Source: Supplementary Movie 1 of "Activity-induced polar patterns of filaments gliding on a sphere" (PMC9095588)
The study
The authors make a cell-free system in which short actin filaments (mode length about 0.6 µm) are enclosed in giant lipid vesicles. Biotinylated heavy meromyosin motors, linked through streptavidin to biotinylated lipids, propel the filaments along the inner membrane surface using ATP. PEG pushes the filaments onto the membrane. The authors ask how a closed, curved surface affects how the filaments organise.

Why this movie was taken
It follows one vesicle over time at 100 nM encapsulated actin, the lowest concentration in the range used. The only fluorescent label is Alexa Fluor 488 phalloidin on actin; motors and membrane are not labelled. Colour appears to show intensity, from dark purple (low) to orange-yellow (high). Single panel, probably a z-projection of a confocal stack, so near and far sides of the sphere may overlap; this is not stated for this movie. The printed clock, read as h:min:s, runs from 00:00:00 to 01:18:35 over 62 frames, about 77 s apart if evenly spaced. Scale bar 10 µm.

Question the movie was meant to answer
How are the actin filaments distributed and oriented on the vesicle surface, and does this change over time?

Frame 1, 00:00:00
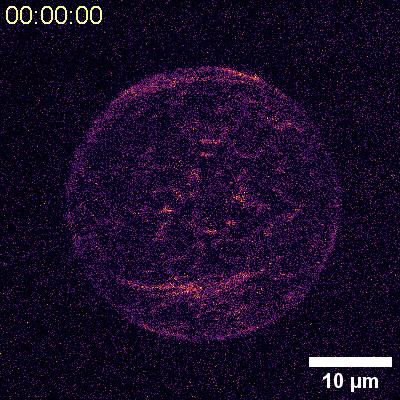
Heavy meromyosin motors, tethered through biotin and streptavidin to the inner lipid leaflet, use ATP to push short, phalloidin-stabilised actin filaments along the membrane, while PEG depletion keeps the filaments pressed against it. In this kind of gliding assay each filament moves along its own axis with its pointed end leading. The tethers sit in lipid, so some of the force is probably lost to motors slipping in the bilayer. Filaments can align when they collide, and on a closed sphere they never meet an edge, although the curvature bends any stiff filament. The experiment asks whether this confinement, with sparse actin, organises where the filaments go and which way they point.

Here the filaments already line the inner surface of a vesicle about 33 µm across: phalloidin signal traces its outline, and no strong pool fills the lumen. Coverage is uneven. Small, separate patches and streaks 1–2 µm long lie on the central face in mixed orientations; being longer than a typical 0.6 µm filament, they may be several filaments together or one smeared by motion. Filaments are denser in a curved streak crossing the lower part and along the upper rim, so some local alignment probably exists already. Overlapping near and far sides could exaggerate that density, and one frame cannot show gliding.

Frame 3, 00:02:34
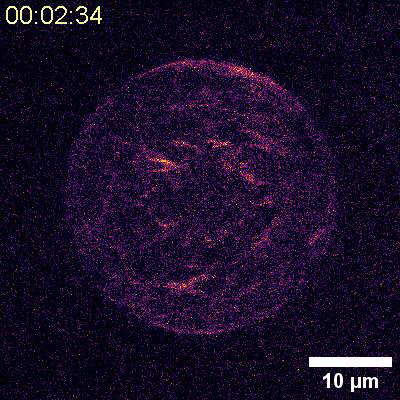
The filaments are being redistributed over the membrane within a minute or two, as expected if the motors are working, and their local alignments do not last. Filaments in the long lower streak first splay into several roughly parallel lines slanting across the lower surface. By 02:34 most of that array has dispersed, leaving a patch about 5 µm long, while new streaks of about 2–3 µm have appeared on the upper central face. The upper rim stays enriched, so simple rotation of the whole vesicle explains this poorly, although swirling of the membrane or lumen could contribute.

Filaments probably align briefly as they collide and glide together, then separate because at 100 nM there are too few neighbours to hold a common direction. Another vesicle in this study, at the same actin concentration, carries a stream moving at 40–50 nm per second. At that speed a filament would cover about 3–4 µm between frames, farther than the spacing between streaks, so individual paths and polarity cannot be followed. No lasting, vesicle-wide order is evident yet.

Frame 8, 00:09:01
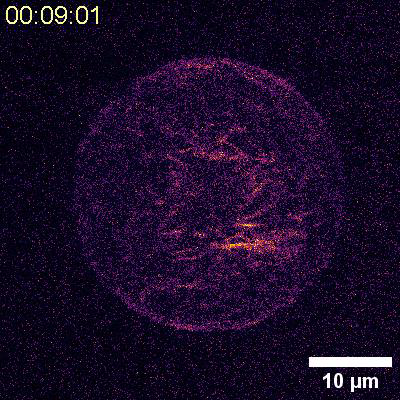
The motors keep shuffling the filaments between dispersed and locally aligned states. The short streaks on the upper central face first regroup into a loose chain to one side of the centre, which by 05:09 has dimmed and lies nearer the upper rim. Around 06:26 the filaments lie in scattered, curved groups. By 07:43 a set of parallel streaks roughly 10 µm long slants across the lower central face, and at 09:01 a more compact, brighter band about 8 µm long lies nearby at a shallower angle. This may be the same group turning as it glides, or newly arrived filaments; the frame spacing cannot tell.

Such streams probably form when chance crowding makes collisions frequent enough to align neighbours, and overlap of the sphere's two sides may add brightness. The upper rim behaves differently: its signal dips slightly around 05:09 but otherwise stays about twice that of the vesicle's sides through 09:01, even as its brightest stretch changes place. That enrichment is so far the most persistent feature. Local order recurs on the face, but no stable vesicle-wide axis has emerged, and filament polarity remains unknown.

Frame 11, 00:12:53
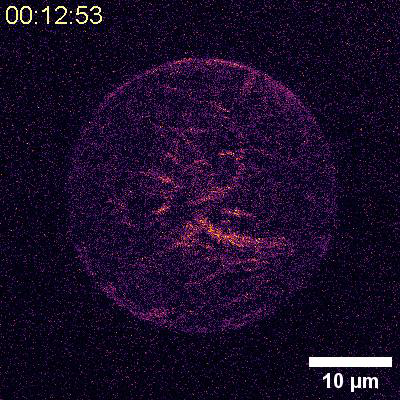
The filaments now keep one crowded stream going for minutes, even though its direction keeps changing. From 09:01 to 12:53 the band stays on the lower central face. It tilts one way at 10:18, tightens into a dense core about 6 µm long with a trailing tail at 11:35, and by 12:53 has become a bent stream about 11 µm long. A second, weaker group meets its end at a steep angle. My earlier statement that local alignments do not last was too broad: at least this crowded zone outlives the gap between frames.

Filaments probably enter and leave continually, with collisions aligning newcomers while there are enough neighbours. A locally higher motor density could also hold the stream here, but motors are unlabelled. Elsewhere, sparser filaments still reshuffle: an arc about 4 µm long on the upper face at 11:35 has given way to short streaks of mixed orientation by 12:53. Order therefore remains local, with no axis shared across the vesicle.

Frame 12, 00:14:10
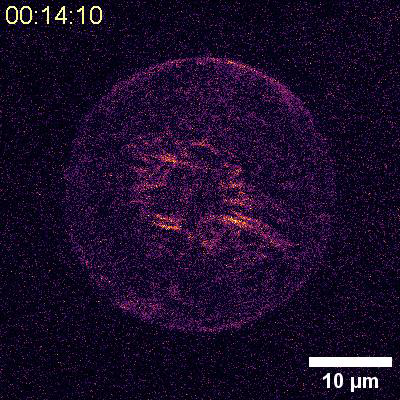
The filaments' crowded stream is loosening into several smaller groups, so it is a temporary gathering rather than a fixed structure. By 14:10 the group that met it at a steep angle is gone, and the stream has lost its bent inner end; a thinner outer limb about 10 µm long keeps much the same course. A separate group of parallel streaks, about 3 µm long, lies across a sparse gap from it. More short streaks line both sides of the upper central face, around a thinly covered patch.

Many of these streaks now share a similar shallow tilt across more than 10 µm, recovering an agreement that had slipped at 12:53. Although they outline a rough ring, those on its sides lie across it rather than along it, which argues against filaments circulating in a vortex. Neighbours probably keep a common heading as the stream spreads. However, if the optical planes were recorded in sequence, one moving group could appear as several stacked streaks, so this wider alignment is tentative.

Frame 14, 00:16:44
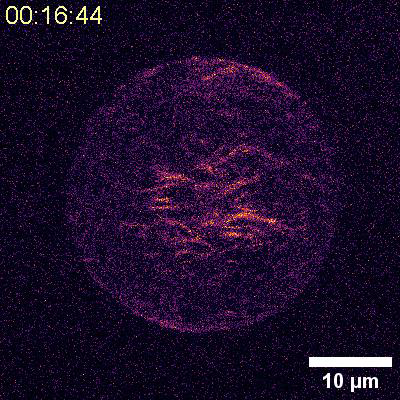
The filaments keep the shared, roughly crosswise alignment of 14:10 even while they rearrange and spread back across the sparse centre. By 15:27 the two flanking groups persist, though several streaks on one side tilt opposite to those facing them. By 16:44 the gap between the groups is crossed by streaks, a weak bent stream about 10 µm long arches over the upper central face, and a brighter one about 6 µm long lies below it.

The common direction swings by only about 10°, from a shallow tilt to almost exactly crosswise, and very few streaks stand steeply. This fits collisions that align nearby filaments while separate groups keep slightly different headings, so alignment here outlasts the particular streams that carry it. Sequential recording could still produce some of the stacked streaks.

Filaments also stay enriched along the upper rim, with one streak now just inside it. The central crowding has lasted minutes even as its streams rearrange, perhaps through continual exchange, but individual filaments cannot be followed to test this.

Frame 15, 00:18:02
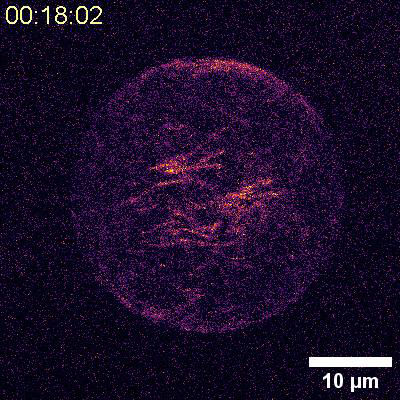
The filaments have regrouped into three loose streams, so local alignment keeps re-forming with new partners. By 18:02 the bent stream over the upper central face and the brighter one below it are gone. One new group has a dense core from which two lines about 5 µm long diverge, with a separate curved streak beside it. A second group, about 8 µm long, lies across a sparse gap with a similar tilt. A third, lower down, is flatter, and some of its streaks cross.

The diverging lines could be filaments merging into a stream or leaving it; without known polarity, the two look alike. Nearby streams sharing a tilt while the third differs again points to order set locally by collisions. The central crowding persists, but membrane facing the objective may show filaments more clearly there, so it need not reflect extra filaments.

At the upper rim, the distinct streak has given way to a broader, more diffuse enriched band.

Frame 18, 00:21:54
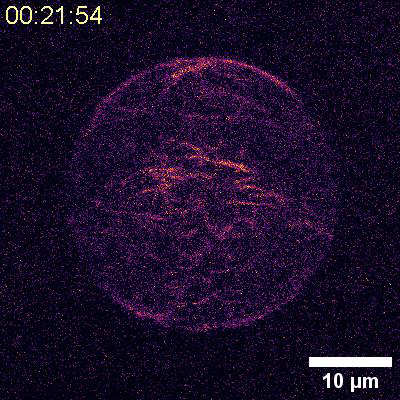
The filaments keep exchanging partners and turning, and the crowded zone has lost its lower part. At 19:19 the streams are short groups around a sparse centre, including a compact cluster about 3 µm across where filaments may be converging or splaying. By 20:36 two parallel streaks remain on one flank, and the brightest patch lies on the lower face. By 21:54 that patch has dispersed, and the filaments form a loose arch across the middle of the face: one flank keeps its shallow tilt, while streaks on the other now slope the opposite way, the longest about 8 µm.

Despite this turnover, most streaks again lie broadly crosswise, with only a brief steep one at 20:36. A weak axis shared across the central face is therefore possible. Curvature alone should not choose it, because a sphere bends filaments equally in every direction; filaments following recent neighbours could. Along the upper rim, filaments stay enriched, with a distinct streak again just inside it.

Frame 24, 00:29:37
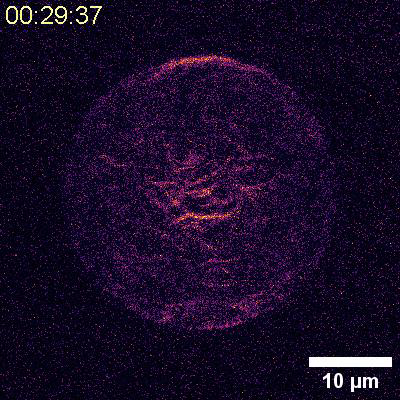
The filaments keep changing neighbours but repeatedly return to similar orientations, which strengthens the case for a weak shared axis across the central face. The arch breaks up by 23:11 into a loose ring of streaks tilted both ways. From 24:28 most streaks slope in one direction, and by 25:46 they have condensed into short, bright parallel groups. These rearrange with occasional steep streaks, and at 29:37 the filaments form a nearly crosswise stack, its longest stream about 8 µm, in a zone about 14 µm wide, narrower than at 21:54.

Collisions probably renew these local streams along headings inherited from earlier ones. However, polarised excitation could make crosswise filaments look brighter, because Alexa 488 phalloidin dipoles lie along the filament (PMC11071302). Some other vesicles in this study also show mostly crosswise streaks, though others hold steep or oblique streams, so such a bias could contribute without dictating direction. The upper rim, where the membrane also runs crosswise, stays enriched throughout while the vesicle's sides remain faint, so real crowding and this bias may both act. No lasting band or vortex is evident.

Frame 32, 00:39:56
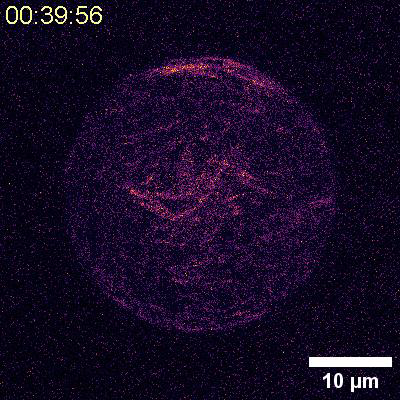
The filaments leave the crosswise stack and keep regrouping into oblique, bent streams, so the shared axis I favoured at 29:37 now looks weaker. The stack breaks into short streaks by 30:55. By 33:29 filaments form two flanking groups, one a hooked arch, then crowd into a compact central cluster at 34:47. This opens into slanting streams by 36:04, and a curved band gathers on one flank at 38:39. At 39:56 thinner streams meet in an open V, with arms about 5–6 µm long, and another slopes away beyond it.

Such a sharp bend is unlikely to be a single stiff filament; more probably, streams of short filaments meet or turn there. The central signal is fainter after 34:47 while the actin signal of the whole vesicle stays nearly constant. Filaments spreading out, or lying less favourably for excitation, therefore explain this better than bleaching.

Near the upper rim, filaments now occupy two arcs, distinct from about 33:29 onward and recurring through 39:56. Enrichment there outlasts any central stream, although projection could separate streams lying at different heights.

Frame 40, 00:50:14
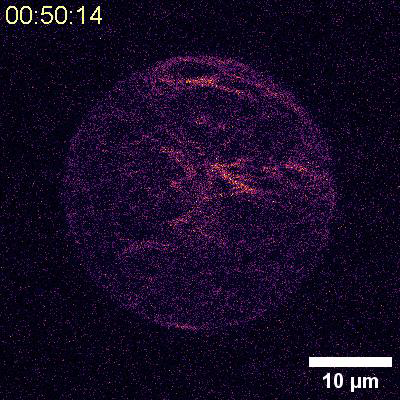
The filaments hold one bent pattern for about five minutes, longer than most earlier streams, and one of its bends stays put even after the rest is rearranged. The V seen at 39:56 becomes part of a zigzag whose steep middle arm sharpens and remains through 45:05. By 46:22 it has given way to a compact streak about 5 µm long, then to lines meeting at a bright point at 48:57, close to the zigzag's upper bend. At 50:14 several streams spread from there, the densest about 6 µm long. Filaments probably keep gliding through this spot, each following recent neighbours; without polarity, converging and diverging traffic cannot be separated.

A second route runs over one flank. By 42:30 a faint stream reaches the vesicle's edge there; filaments gather along that steep rim from 43:48 to 46:22, and from 47:40 a streak extends inward again. They may be passing around the sphere's limb between its two faces. Optical bias toward crosswise filaments cannot explain this steep enrichment.

Near the top, the inner arc separates from the rim by 45:05, and by 48:57 filaments outline a flattened loop around a sparse patch. This could be a small ring seen obliquely, or two streams at different heights.

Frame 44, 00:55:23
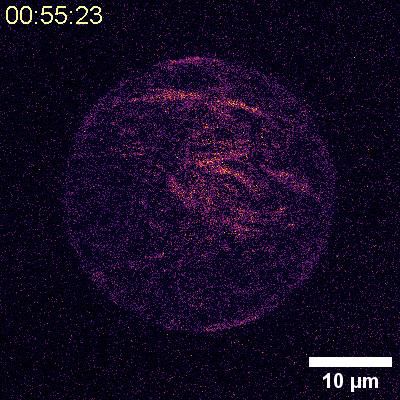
The filaments near the top now look like a lasting stream whose path drifts over the membrane, so my 29:37 view that no lasting band was evident no longer fits. The inner arc, recurring since about 33:29, moves step by step from about 3 to 4.5 µm inside the rim and spans about 16 µm by 55:23, with a gap near its middle. Allowing for the tilt of the membrane, this is about 7 nm per second, several times slower than the 40–50 nm per second of a stream in another 100 nM vesicle of this study. Filaments probably travel along the arc, newcomers following the same route while the route moves sideways. As it leaves, signal at the upper rim falls by about a quarter. Slow rotation of the vesicle or membrane flow could also contribute.

The loop's outline weakens as the arc moves away, so a small closed ring is less convincing. Meanwhile, a bent central stream keeps its apex from 51:32 through 54:06, close to the bend of the earlier zigzag, then fans into several streaks by 55:23. One flank carries its own sloping stream, while the opposite lower face stays sparse. Order is therefore regional, and polarity remains unknown.

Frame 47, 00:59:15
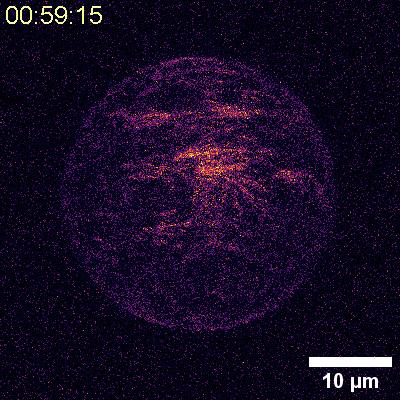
The filaments are crowding into a hub where several streams meet, and they do so close to where central streams have been bending since the zigzag of about 40 minutes. The hub therefore grows on an existing junction rather than at a new place. By 56:41 separate streaks surround the old fan. At 57:58 they join a dense core with an arm about 8 µm long on one flank, shorter arms opposite and a steep stem below. By 59:15 the core is about 8 µm wide, the long arm has broken up, and the stem has spread into a fan of fine lines.

Signal at the hub rises by roughly half between 55:23 and 59:15, so filaments are probably arriving faster than they leave, perhaps because converging streams jam or turn there. Streams of different headings must meet somewhere on a closed sphere, and this may be such a misaligned spot, but overlap of the two sides could also stack unrelated streams.

The gap in the upper arc now separates two segments. One moves about 2.4 µm further from the rim, the other only about 1 µm. With the hub nearly stationary, rigid vesicle rotation becomes a weaker explanation for the drift.

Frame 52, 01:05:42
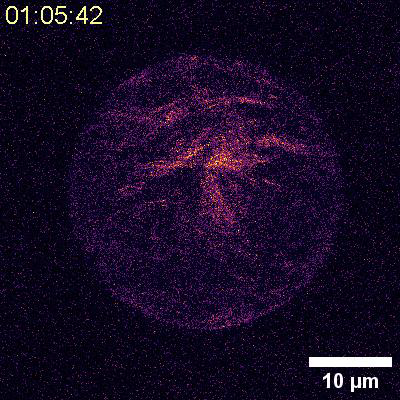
The filaments now hold the hub as a lasting junction, so the pattern outlives the streams that first built it. From 01:00:33 one arm arches away on one flank; by 01:01:50 another reaches in from the opposite flank and then thickens to about 8 µm. The steep stem persists, spreading and narrowing again, and by 01:05:42 is a compact stream about 6–7 µm long. Repeated meeting at one place makes chance overlap of the sphere's two sides less likely.

Hub signal fluctuates rather than climbing, so arrivals probably now roughly balance departures, weakening my jamming idea. Filaments could glide up the stem and split into the arms, or merge the other way; polarity is still hidden. The arch with a stem on its concave side resembles a half-integer orientation defect, the kind spherical nematics require, but coverage is too patchy to confirm it.

The two upper segments persist as a shallow arch, but their drift from the rim has stalled and slightly reversed. Most of the lower face is sparse.

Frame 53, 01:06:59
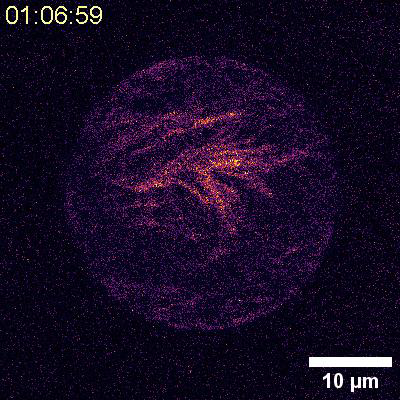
The filaments keep the hub as a junction but reroute traffic through it, which suggests the junction is sustained by turnover rather than frozen. The gap between the hub and one flank's arm has closed, so a continuous stream about 12 µm long now runs into the core. The stem has split into two lines, one leaving near that arm's inner part, that rejoin about 5–6 µm from the core. Filaments are therefore probably passing directly between arm and stem, though polarity still hides whether they merge or divide there.

The opposite arm no longer curves down like an arch: one branch slopes up and another down. That makes the half-integer defect resemblance I noted at 01:05:42 less clear.

The upper arch has given way to a broken, oblique line about 13 µm long, roughly parallel to the hub's nearest arm and about 2 µm closer to it. The arch may have swung round, or filaments may have regrouped on a new route, perhaps aligning regionally.

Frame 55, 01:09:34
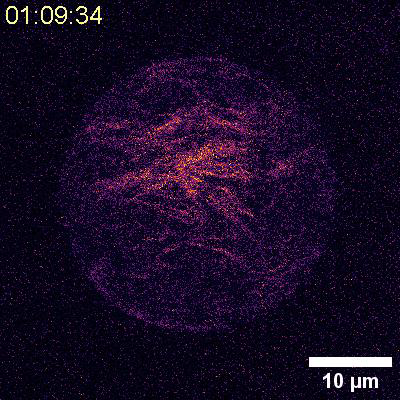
The filaments keep the hub dense but shift its centre toward one flank, so the junction moves as its traffic changes. At 01:08:16 the core thins slightly while the long arm brightens over about 7 µm and the split stem gives way to one slanting stream. By 01:09:34 the core has regained its density, its brightest part lies about 4 µm closer to the arm than at 01:06:59, that arm is dimmer, and a gap separates the core from the stem's remnant. A group probably travelled inward along the arm. At the 40–50 nm per second seen in another 100 nM vesicle of this study, 77 s would be enough for it to cover such a distance, though local regrouping fits equally well.

The upper oblique line breaks up, and its filaments or newcomers form two segments tilted opposite ways, again an arch about 11 µm wide. A faint arch about 10 µm wide also appears on the previously sparse lower face. It lies across the old stem's direction, further weakening the half-integer defect idea, unless it is on the sphere's other side.

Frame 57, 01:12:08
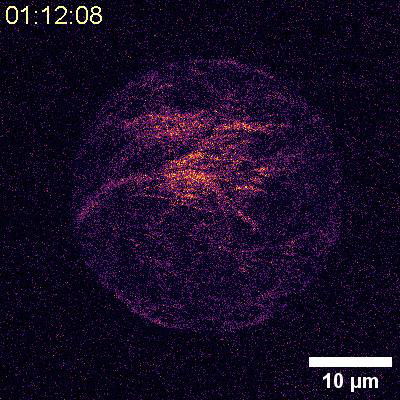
The filaments make the hub denser and keep a long route feeding or leaving it, while its centre stays displaced toward that route. By 01:10:51 they crowd into a brighter core, which remains about 6–7 µm wide at 01:12:08 with one flank's arm still attached. That arm has brightened and now extends as a curved stream about 11 µm long to the vesicle's side. A path running straight over a sphere looks curved in projection, so part of its bend may be geometry rather than filaments turning.

The core now lies about 4 µm nearer this flank than at 01:08:16. Arrivals along the arm may be pulling the balance of traffic that way, though slow membrane flow could also carry it.

The stem dwindles to a thin streak about 3 µm long, and the lower arch fades, so those routes last less well. Above the hub, the tilted segments flatten into a broad crosswise patch about 10 µm wide and a streak beside it. A faint oblique stream now seems to join that streak to the core, suggesting traffic may pass between the two regions, though polarity and depth are unresolved.

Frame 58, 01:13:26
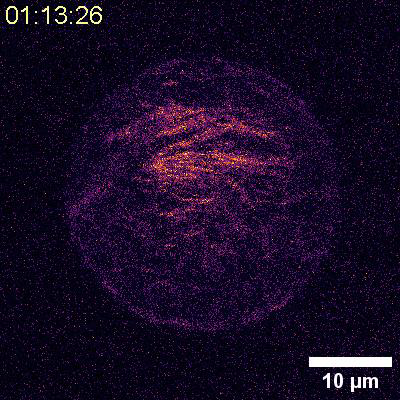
The filaments are stretching the hub from a compact core into a crosswise stream, while traffic between the hub and the region above it becomes better defined. The core, 6–7 µm wide at 01:12:08, is now a band about 12 µm long with a fainter tail reaching toward one side of the vesicle. Filaments are probably aligning as they glide through the junction and spreading along a shared axis.

The faint oblique link has sharpened into a stream that leaves the band's other end and arches over about 14 µm, with sparse membrane separating it from the band. This supports an exchange route between the two regions, although polarity and depth remain hidden.

The long curved arm has dimmed by roughly a third, and its junction with the core is faint, but it still runs along nearly the same course to the vesicle's side. Fewer filaments are probably using a route that is itself still in place. The stem is barely visible, and short, mostly crosswise streaks now lie below the hub, perhaps filaments dispersing from it.

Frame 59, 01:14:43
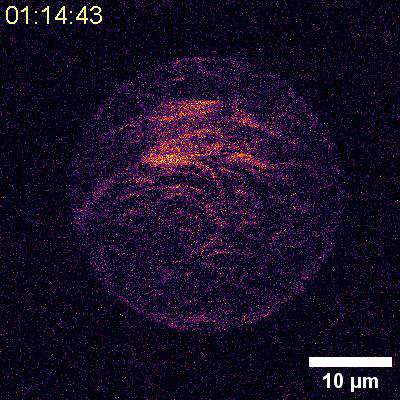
The filaments have broken the crosswise stream apart and spread into the membrane between the hub and the region above it, so the stretching I described at 01:13:26 did not last. The 12 µm band is now a core about 6 µm wide, the densest so far, and a separate, downward-bending segment about 5 µm long. The sparse strip that outlined the arched link is partly filled by diffuse signal reaching an upper patch about 7 µm wide, and only the arch's far limb remains distinct. Filaments are probably crossing between the two regions over a broad front, although smearing during the scan or overlap of the two sides could also blur separate streams.

The long curved arm still runs to the vesicle's side, as strong as at 01:13:26, so this route has outlasted several changes at the hub. Near its inner end, below the core, the short streaks have given way to a thin arch about 10 µm long, and a line leaving the core curves downward outside the arch's far end. These roughly nested arches revive the half-integer defect resemblance I had weakened, probably because gliding filaments turn together around a misaligned spot, but their signal is faint and their polarity unknown.

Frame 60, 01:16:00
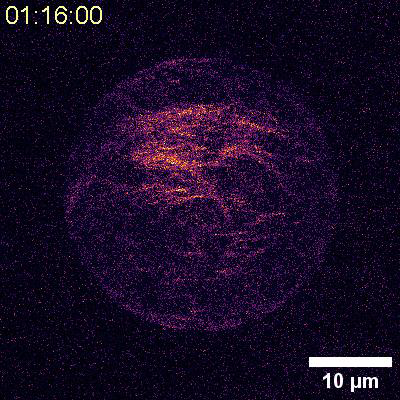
The filaments are dispersing from the hub into a wider crowded region, so the dense core no longer dominates. The core is still about 7 µm wide but dimmer and looser. The upper patch has spread into a grainy, shallow arch that, with its far limb, spans nearly 20 µm. Below the core, the thin arch has become a thicker set of mostly crosswise streaks about 10 µm long, with diffuse signal reaching it from the core's inner end. Filaments are probably being redistributed between these zones, although polarity hides the direction.

That lower band has flattened, weakening the nested-arch pattern I revived at 01:14:43. The bent segment beside the core still curves roughly parallel to the upper arch's limb, so neighbouring streams turn together only on that flank.

Short, similarly tilted streaks now occupy the formerly sparse lower flank. They could be filaments gliding away from the crowded region and still sharing a heading, or a group on the sphere's other side.

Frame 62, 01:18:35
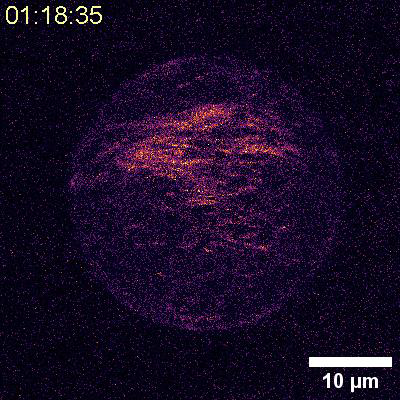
The filaments stay crowded in the same upper region while rewiring its streams, so the region outlasts any route through it. At 01:17:18 one limb of the upper arch curves down into the core and the lower band bends into an arch with a tilted arm about 5 µm long. By 01:18:35 that arch has gone, the core is a looser patch about 8 µm wide narrowing toward a small crosswise group below, and the upper stream lies across a thin gap from it. The nested arches I called weakened at 01:16:00 therefore briefly returned, without lasting as a stable defect would. The core lies about 7 µm nearer one flank than at 01:08:16, so the junction itself has been travelling.

The bent segment has flattened into a crosswise streak about 7 µm long. The lower-flank streaks vanish, then scattered short ones appear nearer the centre, probably sparse filaments still passing through.

Over the movie, filaments go from brief streams to a persistent crowded zone, probably sustained by exchange and collision alignment. Density contrast across the face about doubles while total actin signal barely changes, and each frame resembles the next far more than at the start. Streaks have been strongly crosswise since about 01:12, but only within this region: no vesicle-wide axis or vortex is seen, and polarity remains unknown.

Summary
Membrane-tethered heavy meromyosin uses ATP to propel short actin filaments along the vesicle's inner surface, while PEG keeps them pressed against it. Colliding filaments probably align, and a closed surface gives them no edge at which to stop.

At 00:00:00 filaments already line the membrane unevenly, with small scattered groups on the central face and enrichment along the upper rim. From about 00:02 to 00:31 local streams form, turn and disperse, often within one or two frames (77–154 s), although the central crowding, its mostly crosswise alignment and the rim enrichment outlast them. Patterns then persist longer: a bent stream near 00:40–00:45, whose bend remains a meeting point afterwards, and an arc near the upper rim from about 00:33, which drifts away from it until about 00:59 as the rim dims.

By 00:57:58 several streams meet in a dense hub close to that bend. Its arms keep rearranging, and after 01:08 the hub shifts about 7 µm toward one flank while staying dense until about 01:15. Crowding then spreads, and by 01:18:35 mostly crosswise streams occupy the upper central face, while the lower face is sparse. Collisions and continual exchange explain this gradual build-up of streams best, but individual filaments were not tracked.

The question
The movie answers partly. Filaments are unevenly distributed throughout, and the unevenness grows: density contrast across the face about doubles, and the upper face goes from slightly fainter than the lower to about twice as bright, while total actin signal barely changes. So filaments are mainly redistributed, with little sign of bleaching. Patterns also become longer-lived: the correlation between successive frames rises from about 0.4 in the first ten minutes to about 0.8 in the last twenty.

Neighbours are often parallel. Alignment on the central face is mostly crosswise early, mixed from about 00:36 to 00:53, and strongly crosswise again after about 01:12. I see no vesicle-wide axis, belt or vortex. A sphere's curvature favours no direction, and the dye's orientation could exaggerate crosswise filaments, so this axis needs caution. Polarity cannot be seen, 77 s gaps hide gliding paths, and projection may overlap the two sides. One vesicle cannot show what is typical at 100 nM.

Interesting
1. The filaments build a hub close to where streams had been bending since about 00:40, keep it for over ten minutes while its arms change, then shift it sideways after 01:08. This could be a traffic crossing sustained by turnover, or a misaligned spot. In more crowded vesicles of this study, the authors report half-integer defects where streams collide, transient at 150 nM actin and unresolved at 300 nM. Confidence is moderate for persistence and shift, low for a defect here. Faster imaging with a few differently labelled filaments would reveal headings and residence times.

2. The upper arc drifts sideways from about 00:41 to 00:59, at roughly 7–8 nm per second along the curved membrane. That is several times slower than the 40–50 nm per second reported for a stream in another 100 nM vesicle. Its route may shift as filaments are replaced, or the membrane may flow; the nearly stationary hub argues against rotation of the whole vesicle. Confidence in the drift is moderate, in its cause low. Tracking lipid-bound beads would separate these.

3. Crowding becomes lopsided from about 00:40: the upper face fills while the upper rim fades to less than half its earlier signal. Alignment may recruit filaments into a dense phase, or motors may be clustered there. Confidence is high for the imbalance in the image, low for the mechanism. Labelled motors, separate optical sections and an ATP-free control would test it.

